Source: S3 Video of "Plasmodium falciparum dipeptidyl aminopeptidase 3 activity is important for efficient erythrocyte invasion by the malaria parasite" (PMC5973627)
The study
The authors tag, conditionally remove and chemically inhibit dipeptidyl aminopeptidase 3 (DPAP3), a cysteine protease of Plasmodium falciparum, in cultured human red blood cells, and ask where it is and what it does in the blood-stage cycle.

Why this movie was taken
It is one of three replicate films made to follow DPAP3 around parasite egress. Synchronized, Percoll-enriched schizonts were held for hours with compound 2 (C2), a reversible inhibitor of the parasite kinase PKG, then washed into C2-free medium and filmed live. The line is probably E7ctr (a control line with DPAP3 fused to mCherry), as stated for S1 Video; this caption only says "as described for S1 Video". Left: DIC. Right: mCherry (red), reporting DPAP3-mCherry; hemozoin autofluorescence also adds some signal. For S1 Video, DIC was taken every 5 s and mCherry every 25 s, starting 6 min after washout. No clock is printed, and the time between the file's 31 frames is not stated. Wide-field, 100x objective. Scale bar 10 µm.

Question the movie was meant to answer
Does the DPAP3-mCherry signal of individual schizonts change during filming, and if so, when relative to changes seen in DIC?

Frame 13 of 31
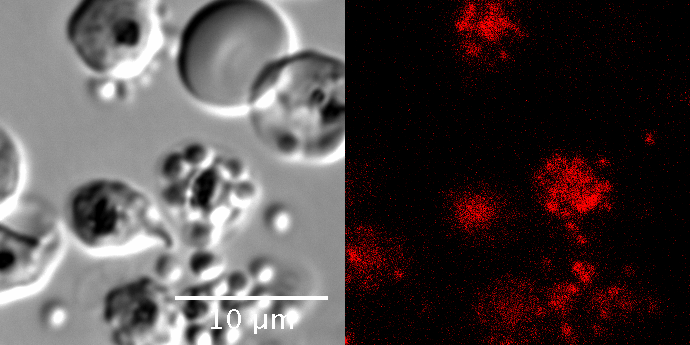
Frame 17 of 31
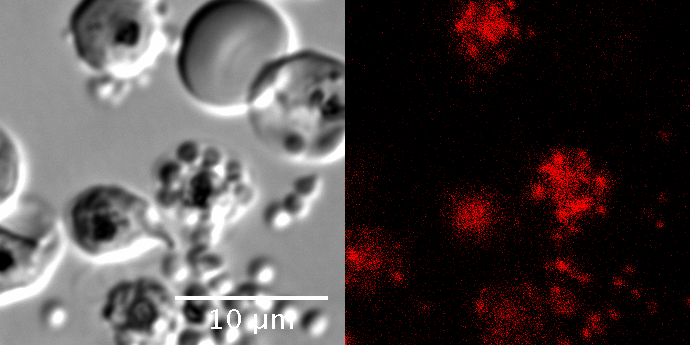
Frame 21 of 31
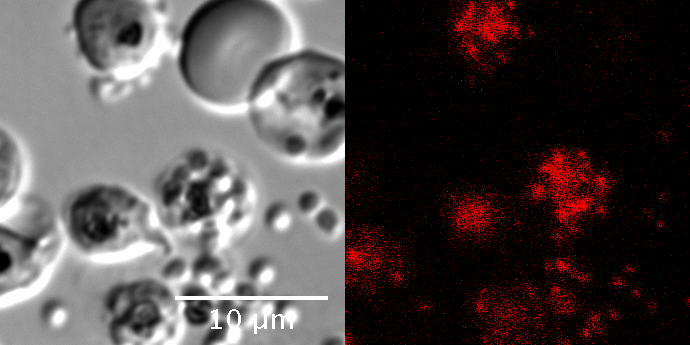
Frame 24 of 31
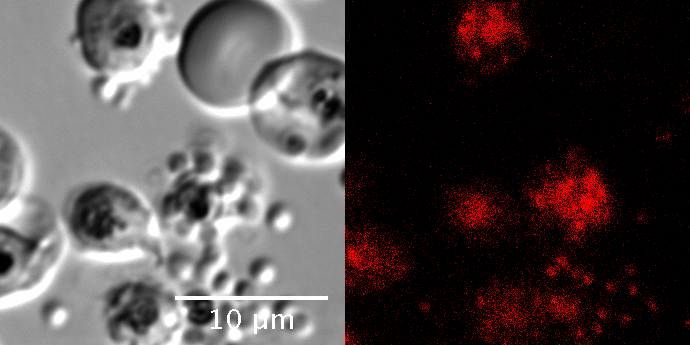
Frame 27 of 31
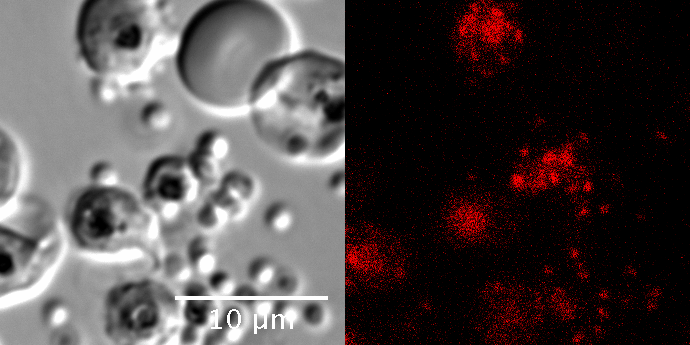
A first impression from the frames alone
DPAP3-mCherry turns from clumpy to smooth at near-constant total just before rupture. Frames: the frame 17 exposure is clumpy with small gaps. At frame 22 the signal is smoother and fills the cell, with little loss of total. Puncta in the nearby freed merozoites remain distinct at frame 22 and the neighbour's core is unchanged, so general defocus explains this poorly. Inference: vesicular DPAP3 may have discharged into the still-closed red cell, which would put secretion before release. Merozoites tumbling to other heights is a real alternative.

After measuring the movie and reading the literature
Red signal smooths briefly before one schizont bursts
One malaria-infected red cell looked smoother in a single red exposure before it burst, but the change is not clearly larger than in a non-bursting neighbour and is gone in the next exposure, so blur and merozoite movement are likelier than visible secretion, though the film cannot settle it.

The tests that would decide this, a z-stack, a non-secreted merozoite marker or a secretion block, do not exist for this film. The cause below is inferred.

DPAP3 sits in vesicles at merozoite tips, so its tag should look clumpy, and more even if it empties into a closed red cell. The first reader saw that between frames 17 and 22. It is there in 1 cell, in 1 pair of exposures; the film has only seven red exposures. Granularity falls by 23% (ratio 0.77, 95% 0.63-0.91) while displayed total rises 6-7%. The red cell opens in DIC at frames 24-25.

Whether the change belongs to this cell depends on the control. Against the left neighbour it does (0.66, 0.48-0.93). Against the upper schizont, which also never ruptures and leans the same way, it does not (0.86, 0.64-1.18). DIC sharpness drops in four of five regions checked and rises in the fifth, so focus changed unevenly.

My preferred reading, about 0.72, is slight focus change plus merozoites moving to other heights. A mild blur suffices numerically, the cell contents were rearranging in DIC, and clumps return in the next exposure (27/22 = 1.50, 1.25-1.85). In S4, 12 non-egressing cells jointly gain total as they lose granularity (r=-0.96). Within this film the evidence is weaker than it first looked: the central-upper correlation is 0.90 for frames 2-22 but only 0.22 once frame 2 is dropped and frame 27 included.

Secretion at this moment keeps about 0.20. Signal falls 48% when the cell opens, though departing merozoites contribute, and partial secretion could leave the clumps seen afterwards. In S4, 2 of 13 rupturing cells smoothed by more than 15% before signal loss (median 0.99). One was a tracking failure; the other did look smooth at unchanged total for two exposures. S1 and S2 give no clear repeat, and one unruptured S2 cell smoothed without bursting.

The paper already claims secretion before red cell rupture, from intensity loss at vacuole breakdown, immunogold label and fractionation (Fig 2, S3 and S4 Figs). By my DIC reading, merozoites here were separated by frames 7-8, making discharge at 17-22 late. Punctate-to-diffuse change was described for SUB1 in fixed cells. What is left as new is one cell's texture change, which does not by itself show secretion.

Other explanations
1. DPAP3 discharged into the closed red cell between f17 and f22: about 0.20. For: the central fall is significant on its own and against the left neighbour; total falls 48% at f27 after opening (574k to 299k), as a diffuse pool would; residual puncta after partial secretion could explain the f27 clumpiness; S4 cell 4 looked smooth for two exposures (frames 85, 90; intensity 156, 144) before loss at 95; the paper shows secretion before rupture by other means. Against: f27 loss also includes merozoites leaving the mask; not significant against the upper cell; at most 1 of 13 S4 cells; merozoites were already well separated in DIC by about f7-8 (my reading), so f17-22 is late for discharge at vacuole breakdown.
2. Uniform defocus alone: about 0.05. Against: left neighbour, far-left cell and free merozoites.
3. Shot noise alone: about 0.03; the interval for 22/17 excludes 1, but one pair was chosen from six.
4. Seconds-level DIC/red timing offset: cannot be excluded; it would move the event closer to rupture, not remove it.

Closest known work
Nearest: PMC5973627 (source; opened passages, Figs 2, 7, S3, S4): same conclusion of discharge into the closed red cell, from intensity loss, IEM and fractionation rather than texture. What remains as new is only the texture change in one cell, unproven as biology.
PMC3649973 (passages opened): SUB1 goes from bright punctate to diffuse/weak in still-intracellular parasites after zaprinast, by IFA; same logic, different protein, fixed cells.
PMC13183284 (passages opened): live pHluorin reporter on plasmepsin X shows exoneme exocytosis about 3 h before egress, and notes merozoite motion makes tracking extremely hard; different protein and reporter.
PMC5839547 (passages opened): DPAP3 punctate in schizonts, found in supernatant and partly kept in merozoites; no live texture measurement in the passages read.

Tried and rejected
Noise as sole cause (bootstrap). Uniform defocus as sole cause. My first argument that S3 granularity simply follows focus was weakened on re-test: high correlations depended largely on frame 2 and on leaving out f27. Cell-specificity: passed against the left neighbour, failed against the upper. S4 automated tracking, corrected by 12 non-egressing cells: 2 of 13, then image inspection: cell 15 out of window, cell 4 genuinely smoother while its DIC position and appearance also change, cell 7 still clumpy. S4 was one DMSO panel of a different line (F8cKO), 25 s red interval. S2: an unruptured cell drifts 0.268 to 0.186-0.208 without rupture, so smoothing is not egress-specific there. Extra caveat: S3 total falls f2 to f7 by 17% (central) and 18% (upper), so that early fall is not specific to the rupturing cell in this displayed file; this does not test Fig 2C, made from more cells.

